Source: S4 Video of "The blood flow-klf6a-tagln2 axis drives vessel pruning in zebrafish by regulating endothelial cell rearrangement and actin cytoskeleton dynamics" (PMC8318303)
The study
The authors use live confocal imaging of zebrafish embryos to study how the caudal vein forms from the ventral capillaries of the caudal vein plexus, and test what blood flow and certain genes do in this remodelling.

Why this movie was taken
It is one of five quick scans, at successive ages, used to measure red blood cell velocity in two neighbouring branches (upper and lower) of a vascular loop. This one is at 56 h post fertilization, in a Tg(flk1:EGFP;gata1a:dsRed) embryo; no treatment is stated for it. Green (flk1:EGFP) marks the endothelial cells of the vessels; red (gata1a:dsRed) marks red blood cells. Single panel, 72 frames; the printed clock runs from 0 to 9.868 s, about 0.14 s per frame. Scale bar 100 µm. The measured branches are not marked in the frames, so which vessels they are is unsure. Cells were tracked by hand in ImageJ.

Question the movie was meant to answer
Do red blood cells move through each of the two neighbouring branches at this age, and how fast?

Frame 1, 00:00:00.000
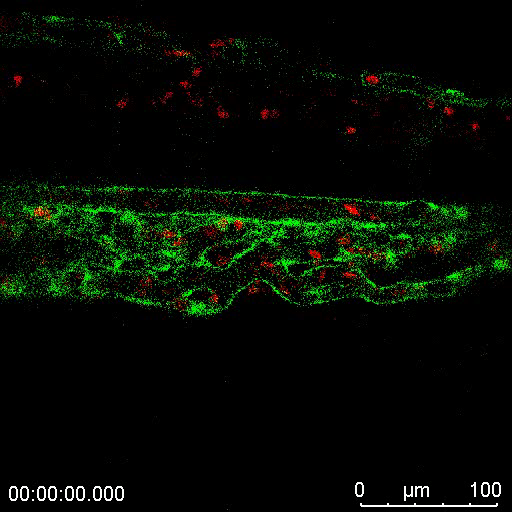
This is the tail circulation of a 56 h zebrafish embryo. The heart drives blood tailward along the dorsal aorta, and blood returns toward the heart through the caudal vein plexus, a mesh of capillaries that also houses blood-forming tissue. By this age the ventral capillaries are normally consolidating into a single caudal vein. In zebrafish brain, loop segments with low, variable flow are the ones pruned (PMC3419171). The scan therefore asks whether red cells pass through both branches of a loop, and how fast.

Here flk1:EGFP outlines the aorta as a straight tube with two nearly parallel walls. Beneath it, endothelial cells still form a mesh around dark gaps, so remodelling appears unfinished. Along the ventral edge, under an arched endothelial wall, a small endothelial island lies inside the ventral channel. It leaves a wide passage above it and a narrow space against the ventral wall, which makes it one plausible loop, though the measured branches are not marked. Another vessel, probably the dorsal longitudinal one, runs faintly along the back.

Gata1a:dsRed cells lie in the aorta and scattered through the plexus, including above the arch and between arch and island, so at least some channels admit blood. Labelled spots between the dorsal vessel and aorta have little endothelial outline; they may be cells in out-of-plane intersegmental vessels or non-circulating reporter-positive cells. One frame cannot separate flowing from stationary cells.

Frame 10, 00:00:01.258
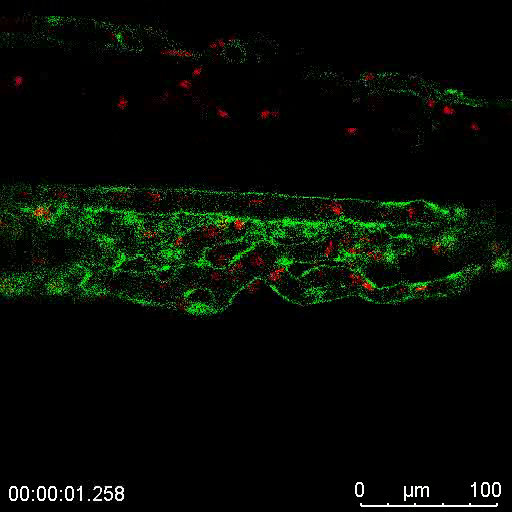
Blood is flowing through the aorta and much of the plexus, because gata1a:dsRed cells there change position from frame to frame while the endothelial walls hold still. Cells occupy both the ventral-edge channel, between its two bounding walls, and the mesh channels just above it. More than one neighbouring route is therefore carrying red cells, though this does not show which ones were measured. Successive cells in the ventral channel appear to pass headward, the expected venous direction, but matching them at 0.14 s steps is uncertain, so I would not assign speeds.

Other labelled cells stay fixed: a pair under the aortic floor, one at the ventral wall's inward bend and others in the mesh. They may be lodged red cells or erythroid cells resident in the blood-forming tissue, so presence alone does not prove flow. The spots between aorta and dorsal vessel also stay put, making free flow in hidden intersegmental vessels unlikely; stalled cells or autofluorescence remain possible. In the dorsal vessel, cells come and go, suggesting it is perfused.

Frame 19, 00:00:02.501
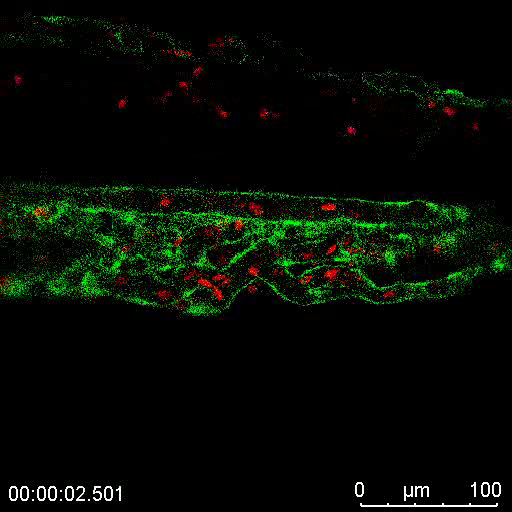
Red cells keep flowing through more than one route of the plexus while its endothelial walls hold still, as expected: remodelling takes hours, flow fractions of a second. Tailward of the ventral wall's inward bend, an arched endothelial wall separates a ventral channel from mesh channels above it. Gata1a:dsRed cells come and go on both sides of the arch, with a bright one just above it at 1.806 s.

The ventral channel itself splits around the small endothelial island beneath the arch. Every red cell passing here takes the wide limb over the island; none has yet entered the narrow limb between island and ventral wall. A limb that red cells avoid, next to one they use, is what a pruning loop would look like, so this small loop is a stronger candidate for the measured pair than the two sides of the arch. Plasma could still pass unseen through the empty limb.

Others repeatedly appear at the crest of the bend, singly or bunched, suggesting that traffic converges through this passage before spreading around a small endothelial ring on its headward side. Cells lie above and beside that ring, so flow may divide again there.

In the aorta, labelled cells switch between many and few within a few frames, through heartbeat-driven pulses or uneven cell spacing. The fixed spot at the bend seems to lie just outside the ventral wall, so it is probably not a lodged circulating cell.

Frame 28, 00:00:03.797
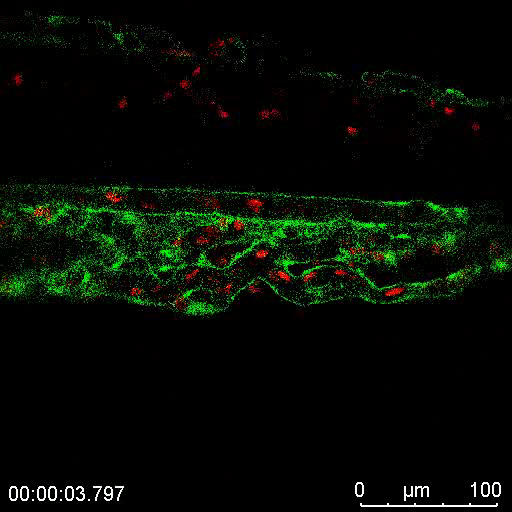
Red cells are returning through the ventral channel in batches. A bunch of gata1a:dsRed cells crosses the crest of the ventral wall's inward bend at 2.640 s; the crest then empties, and holds one and then a few cells again before others crowd just headward of it. That crowd then thins out, which is more consistent with a passing cluster than a blockage. By the end of the interval, cells are strung between the tailward ventral channel, the space between arch and island, and the approach to the bend, tracing one continuous, perfused route. The narrow limb between the island and the ventral wall receives none of them.

The mesh above the arch shows mostly faint, lingering signal now, after brighter cells earlier. It may carry fewer cells, or they may pass out of the focal plane, so unequal flow is only a possibility.

The aorta goes from several labelled cells to few and then regains a couple. This again fits either pulsatile flow or uneven cell spacing. The stationary cells beneath its floor remain in place, and the endothelial walls show no remodelling.

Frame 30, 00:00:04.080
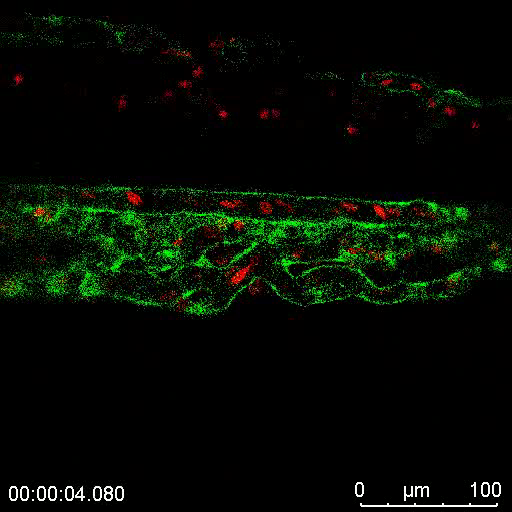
Red cells traverse the ventral route quickly, leaving part of it almost empty between one frame and the next. At 3.943 s, gata1a:dsRed cells still line the ventral-edge channel, the space beneath the arch and the approach to the bend; by 4.080 s, this stretch has few or no bright cells. An elongated red cell, or overlapping cells, lies just headward of the crest, aligned with the passage. Fast headward transit fits, although cells could have left the focal plane. The elongation may reflect cell deformation or motion during the scan.

Meanwhile the aorta goes from sparse to crowded, and two cells appear in the dorsal vessel, supporting its perfusion. A heartbeat pulse could fill the aorta while the venous side drains, but one such switch is weak evidence: zebrafish hearts at this age typically beat two to three times per second, so each beat spans only about three frames.

Faint cells come and go above the arch, so that route probably still carries some flow. The stationary cells and endothelial walls stay put.

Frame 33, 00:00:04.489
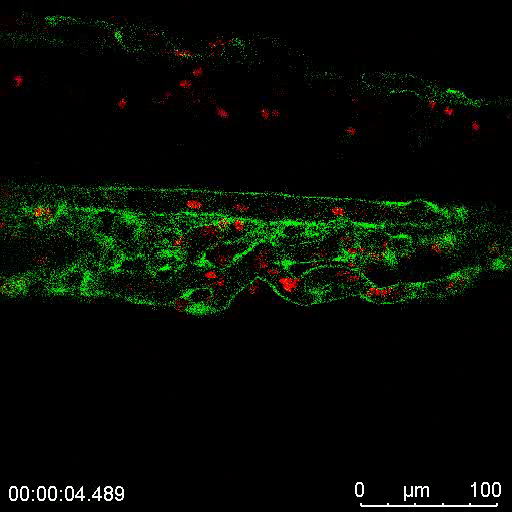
The ventral route refills from its tailward side within about 0.3 to 0.4 s, so its near-emptying at 4.080 s was a gap between batches, not a stall. A gata1a:dsRed cell first appears in the ventral-edge channel at 4.216 s. By 4.353 s a cell has already reached the bend's tailward flank, others follow near the arch's tailward end, and by 4.489 s a bright cluster sits on that flank, with two cells beyond the crest beside the endothelial ring. This order fits headward venous return. Moving the cells together gives a first step of nearly 90 µm and a second of about 50 µm, whereas matching each cell to its nearest successor gives a first step of only about 25 µm, so speed cannot be read from single steps.

Meanwhile the aorta thins from crowded to a few cells. One such reversal cannot tell a heartbeat pulse from uneven cell spacing.

The dorsal vessel loses its two cells by 4.216 s, confirming they were transient. Above the arch, several faint cells hardly move and only an occasional one appears and vanishes, so some of that signal may be resident or slow cells, making flow there harder to judge.

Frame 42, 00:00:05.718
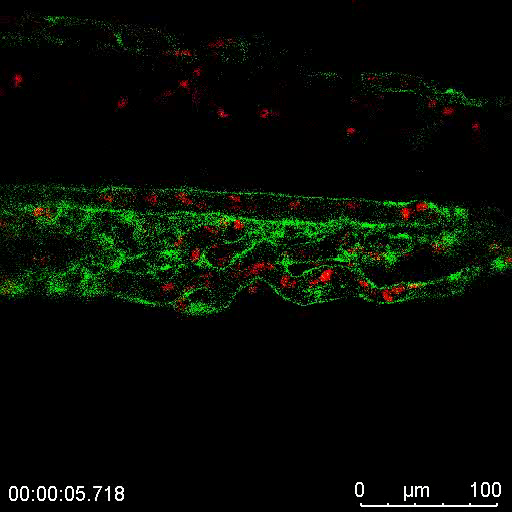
A fresh batch of red cells is crossing the ventral route, again after a lull, so venous return stays intermittent rather than steady. The earlier cluster on the bend's tailward flank is followed at 4.763 s by bright cells at and just headward of the crest, then by smaller cells near the endothelial ring. After sparser traffic, gata1a:dsRed cells gather between arch and island by 5.582 s, and now form a train from the ventral-edge channel, over the island and across the crest. Cells headward of the bend lie both near the ring and in the mesh higher up, consistent with blood dividing there.

Above the arch, a bright cell appears suddenly at 4.626 s and is gone in the next frame. At 5.172 s another lies in the mesh tailward of the arch, and at 5.309 s one lies just above the arch, about 55 µm headward. If these are the same cell, it moved at roughly 400 µm/s. Flow above the arch is therefore well supported, though with lighter visible traffic than below.

In the aorta, a bright group at mid-length is followed by bright cells progressively farther tailward, fitting arterial flow. The uneven steps could reflect pulsatility or mismatched cells. The endothelial walls remain unchanged.

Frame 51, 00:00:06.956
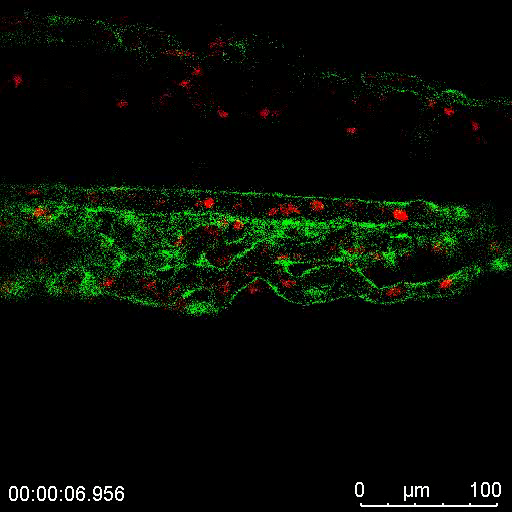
Red cells return through the ventral route in repeated batches, with two lulls bracketing the latest one. The previous train thins, then cells cross the crest of the bend by 6.137 s and only small ones remain at 6.410 s. At 6.547 s a new string of gata1a:dsRed cells fills the space between arch and island, with bright cells behind it in the ventral-edge channel. By 6.683 s cells lie on the bend's tailward flank and just headward of the crest; by 6.956 s traffic is sparse again. The order is headward, but equally bright cells can be paired in several ways, so no speed follows.

Cells also travel above the arch: distinct ones lie there at 6.001 and 6.274 s, the second while cells file through the passage below. At 5.855 s and now, a cell sits at the headward tip of the arched wall, where the two routes probably meet. The upper route is thus perfused repeatedly, if more lightly.

The aorta refills as the ventral route thins, but both were sparse at 6.410 s. A simple alternation driven by each heartbeat, suggested earlier, is therefore not established. Endothelial walls and fixed cells are unchanged.

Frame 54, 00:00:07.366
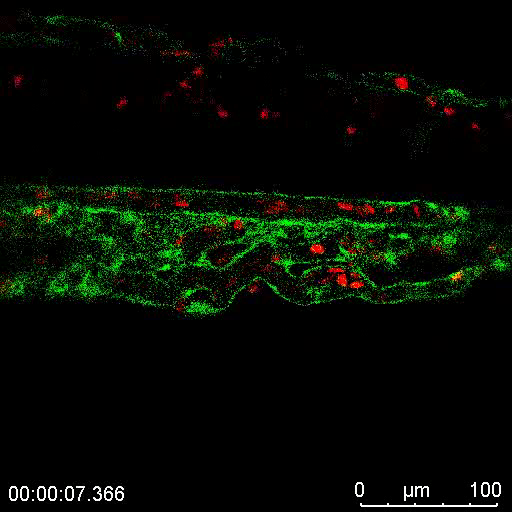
Red cells again use both sides of the arched wall at once. At 7.093 s gata1a:dsRed cells lie beneath the arch, with others headward of the bend near the ring. By 7.229 s bright cells have mostly gone from this stretch, and at 7.366 s three or four crowd between arch and island while one equally bright cell sits just above the arch, in a space that held no such cell a frame earlier. This sudden arrival repeats earlier ones there, though a single position gives no speed or direction and the ventral route still carries more cells. Even this dense group keeps to the wide limb over the island: the narrow limb along the ventral wall stays empty, so red cells are not merely rare there because few are passing.

In the aorta, a bright pair tailward seems to shift only a few micrometres between 7.093 and 7.229 s, then gives way to a differently shaped row. A slow phase of the cardiac cycle could do this, but so could a following pair arriving in nearly the same place after a fast step, so it is not evidence for pulsatility. A cell also appears in the dorsal vessel. The endothelial walls hold still.

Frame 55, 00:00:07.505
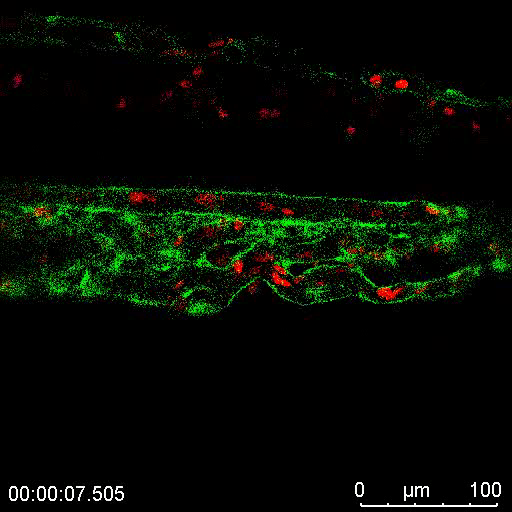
Red cells in both routes appear to advance headward together and converge at the ventral wall's inward bend. The three or four gata1a:dsRed cells beneath the arch have left, and three elongated ones now lie on the bend's tailward flank. If these are the same batch, it moved about 45–50 µm in 0.139 s, roughly 340 µm/s. A bright cluster now occupies the ventral-edge channel behind them, so supply from the tail continues.

The cell above the arch has also gone. It could be the fainter signal above the crest or the bright cell just headward of it, giving steps of about 40–60 µm, or roughly 280–430 µm/s. That would make upper-route flow comparably fast despite its lighter traffic, but the match is uncertain and it may have left focus.

In the aorta, cells are rearranged too thoroughly to match. In the dorsal vessel, a cell occupies the previous position and another has appeared headward of it, through slow transit or replacement. The endothelial walls hold still.

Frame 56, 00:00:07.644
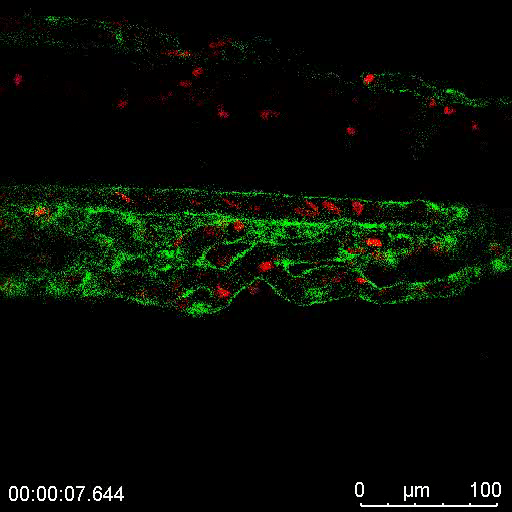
Blood keeps crossing the ventral wall's bend, but the batch is now thinning. The three gata1a:dsRed cells on the tailward flank and the bright cluster in the ventral-edge channel have both left. One cell lies just above the crest and another beside the endothelial ring, consistent with headward passage over the bend and down toward the ring. Depending on pairing, cells moved as little as about 13 µm or, if the whole ventral-edge cluster swept through to the bend, nearly 100 µm, so this interval cannot confirm the 340 µm/s estimate. The cluster's complete disappearance favours a long step.

A bright cell has appeared in the mesh higher up, tailward of the arch, where only faint signal lay before. This suggests red cells also enter the upper mesh from the tail side, though it need not feed the upper branch.

In the aorta, cells are rearranged too thoroughly to give a speed. In the dorsal vessel, two cells become one; successive positions fit headward steps of about 20–25 µm, favouring transit with replacement. Endothelial walls are unchanged.

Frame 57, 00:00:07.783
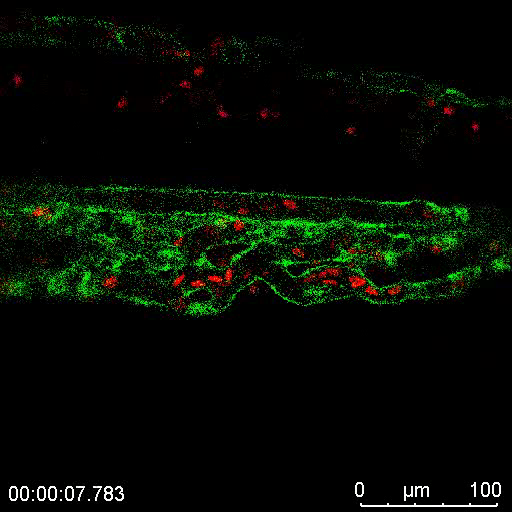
The ventral route refills with a new batch of red cells within one frame, so the thinning at 7.644 s was another lull. Gata1a:dsRed cells now form a train from the ventral-edge channel to beneath the arch, while four elongated cells line up along the upper side of the endothelial ring, favouring that side of the possible split. The crest between them holds only faint signal. Too few bright cells were visible upstream a frame earlier to supply both groups, so some probably came from out of focus or moved farther than one-step matching assumes.

The bright cell in the mesh tailward of the arch is gone, and a dimmer one now lies above the arch. If it is the same cell, it moved about 55 µm headward (roughly 400 µm/s), suggesting that this mesh does feed the upper route; replacement remains possible.

The aorta drops to one bright cell and several faint ones, and the dorsal-vessel cell has left. Endothelial walls are unchanged.

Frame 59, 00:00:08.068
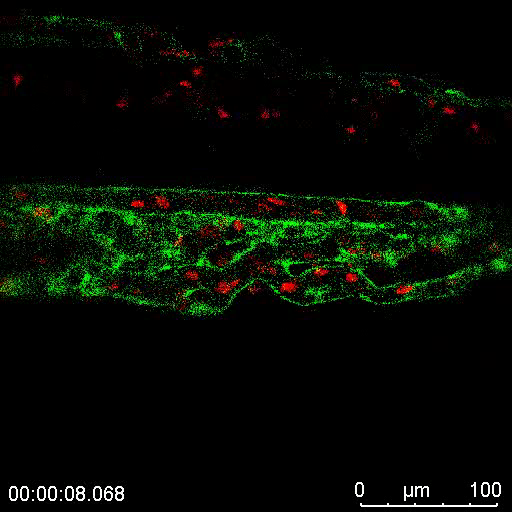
Blood carries the new batch of red cells from beneath the arch over the bend, then brings the next cells up behind them. At 7.922 s gata1a:dsRed cells bunch on the tailward flank and across the crest; by 8.068 s a bright group lies just headward of it, another cell nears the ring, and rounder cells are spaced beneath the arch. Between 7.783 and 7.922 s the row of cells is best matched by moving all of it headward together by about 60–65 µm, roughly 450 µm/s. Pairing each cell with its nearest successor would give less than half that, but would ignore the row's shared spacing. The next interval has no clear match.

The dim cell above the arch is gone by 7.922 s and could be one of those at the crest, about 35 µm away or more. That fits convergence, but only faint signal remains in the upper route.

The aorta refills from its headward side, without a match clear enough for a speed. A cell enters view in the dorsal vessel, while endothelial walls hold still.

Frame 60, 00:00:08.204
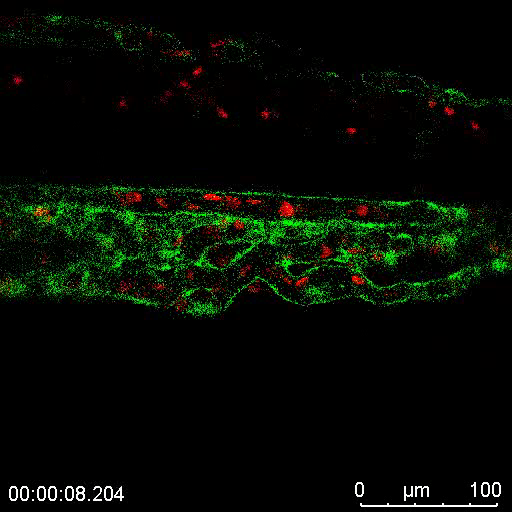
Red cells keep returning headward along the ventral route, but the batch is passing with little visible behind it. The nearest matches move the gata1a:dsRed cell in the ventral-edge channel to beneath the arch's tailward part, and the cell ahead of it to the bend's tailward flank, each about 35 µm in 0.136 s, or roughly 260 µm/s. A longer step of about 80 µm (roughly 600 µm/s) also lines the cells up, so speed cannot be settled here. Only dimmer cells lie over the crest and headward of the ring; the bright group of the previous frame has probably been carried on headward, or has left focus.

Above the arch, a distinct bright cell appears where only faint signal lay before. This repeats the earlier arrivals and strengthens the case that both routes are perfused, but its origin and speed cannot be read.

The aorta crowds along its headward and middle lengths, fitting a fresh arterial supply. The dorsal-vessel cell has left, while endothelial walls and fixed cells are unchanged.

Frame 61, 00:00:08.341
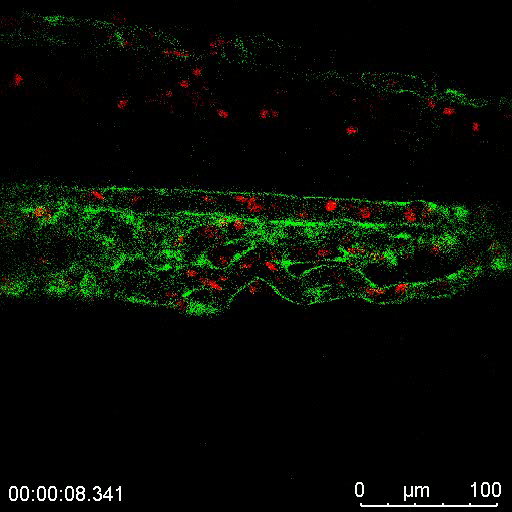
Red cells clear the space beneath the arch and pass over the bend, while new ones enter behind them, so the gap upstream at 8.204 s was brief. Both distinct gata1a:dsRed cells are gone from their positions beneath the arch and on the tailward flank. One bright cell now lies above the flank near the crest, and several elongated ones run along the upper side of the endothelial ring, again favouring that side of the split. If the flank cell moved to the crest, it travelled about 25 µm (roughly 180 µm/s). If both cells moved on together, each travelled about 65–70 µm (roughly 480–510 µm/s); this longer step fits the whole row clearly better, though one interval does not prove it.

Above the arch, a dimmer cell lies almost where the bright one was: it may have slowed, or moved on and left resident signal.

Much of the aortic row could have shifted tailward by about 30 µm, but a shift of about 90 µm fits just as well, because cells are spaced closely compared with how far they travel between frames. Tailward arterial flow is expected, but its speed stays open here. Endothelial walls are unchanged.

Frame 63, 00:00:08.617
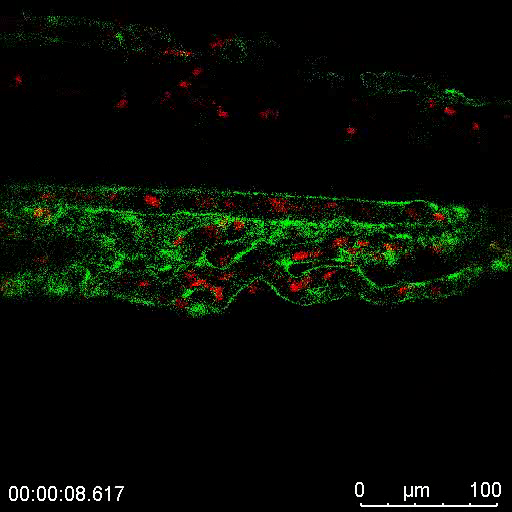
Red cells now pour into the upper route, so both sides of the arched wall are well filled at once. A bright gata1a:dsRed cell enters the mesh tailward of the arch at 8.478 s. By 8.617 s an elongated cell lies just above the arch, with others strung behind it. Moving the entering cell to the one above the arch takes about 60–65 µm (roughly 450 µm/s) and is the best match, although shorter pairings remain possible. This repeats the 7.644–7.783 s sequence, strengthening the idea that this mesh feeds the upper route. The upper route's lighter traffic is therefore intermittent, not constant.

In the ventral route, the pair in the ventral-edge channel probably passed over the island beneath the arch within one frame, a step of at least 55–60 µm (400 µm/s or more). Cells sit almost there again at 8.617 s, more likely replacements than cells that stopped. Headward of the bend, a cell briefly appears in the higher mesh, while others curve around the ring's upper and tailward sides, so blood probably divides here.

The aorta offers no single convincing match: near-zero and long shifts fit about equally. Endothelial walls are unchanged.

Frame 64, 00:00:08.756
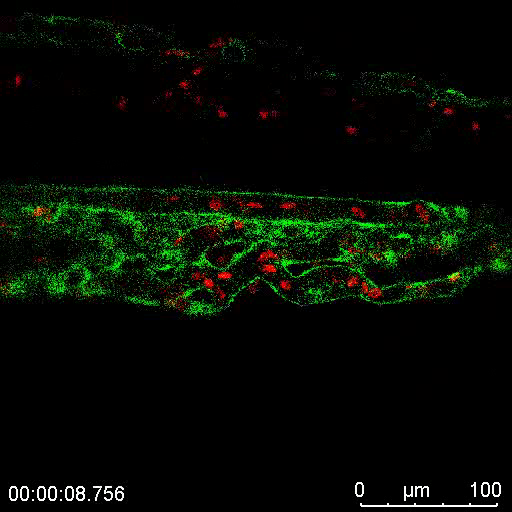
The two routes now deliver red cells to the same place, giving the clearest view yet of their convergence at the ventral wall's bend. The bright gata1a:dsRed cells just above the arch have left, and two now lie side by side over the crest, headward of the arch's tip; a third sits on the bend's tailward flank. The nearest upper-route cell lay only about 25 µm behind, but moving the whole upper-route string forward together needs about 55–70 µm (roughly 400–500 µm/s) and fits much better. In that reading the cells at the crest come from farther back above the arch, and the cell that was just above the arch is already beside the ring. In the ventral route short and long steps fit equally poorly, so the branches cannot be ranked by speed.

The upper mesh keeps only faint signal, as its batch passes, while the ventral route refills from the ventral-edge channel. Headward of the bend, three bright cells line the ring's upper side and a dimmer one its tailward side.

Aortic cells are better defined, but several matches remain possible. The endothelial walls hold still.

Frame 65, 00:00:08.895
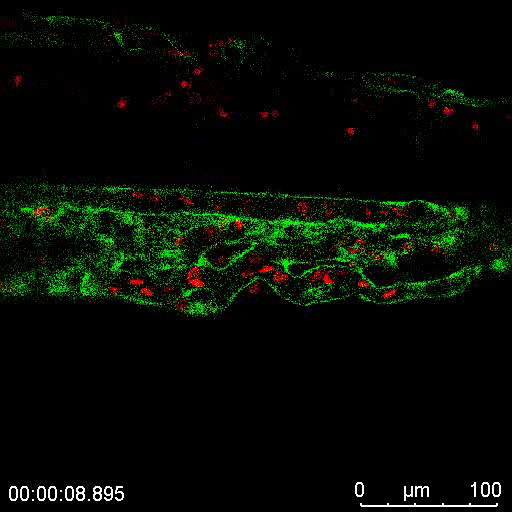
Red cells from the shared passage at the bend now spread headward, showing that this route drains onward past the endothelial ring. The two bright gata1a:dsRed cells over the crest have gone, and a bright pair now sits above the ring's headward part. Two more cells appear in the ventral plexus beyond it, where no bright ones lay before. One consistent reading is that the crest pair moved to the ring and the ring cells moved beyond it, each about 55 µm (roughly 390–420 µm/s). Shorter steps would also fit the ring cells.

The ventral route keeps feeding the bend: cells reach the crest and tailward flank, others fill the space between arch and island, and two follow behind. Possible steps range from about 20 to 70 µm, with the longest fitting best, so its speed is probably no lower than that of the crest pair. None of these cells enters the narrow limb beneath the island. The upper route shows only faint signal above the arch, consistent with a lull after its batch.

In the aorta, new cells enter from the headward side, and the row fits a tailward shift of about 65 µm better than any shorter one. Endothelial walls are unchanged.

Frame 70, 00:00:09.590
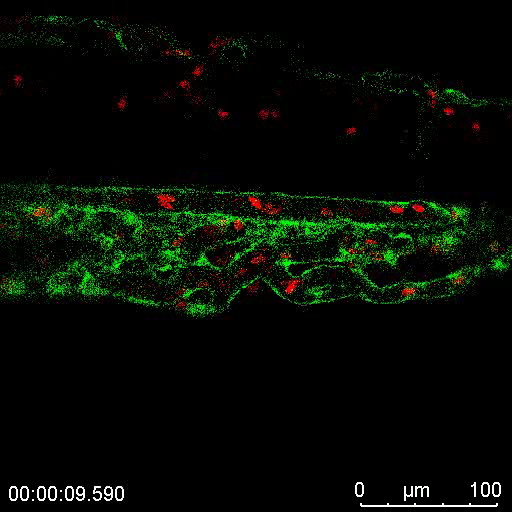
Both routes keep delivering red cells to the bend, and the shared passage drains headward in batches. At 9.173 s one gata1a:dsRed cell lies between arch and island and another above the arch. By 9.312 s cells occupy the bend's tailward flank and the headward tip of the arch. Moving each route's cells forward as a group gives about 58 µm below (roughly 420 µm/s) and 45 µm above (roughly 320 µm/s), but a 63 µm step above also fits, so the branches still cannot be ranked.

Just headward of the crest, two neighbouring cells could have shifted together by 31–35 µm between 9.312 and 9.451 s (roughly 220–250 µm/s) with their spacing kept. A step of about 60 µm, bringing cells from the flank, fits almost as well, so even this orderly pair does not fix the speed. By 9.590 s they have passed on and the ring area holds little bright signal, while new cells wait in the ventral-edge channel and on the flank.

In the aorta, a group entering headward at 9.034 s is followed by crowding farther tailward by 9.451 s, fitting arterial supply. Endothelial walls are unchanged.

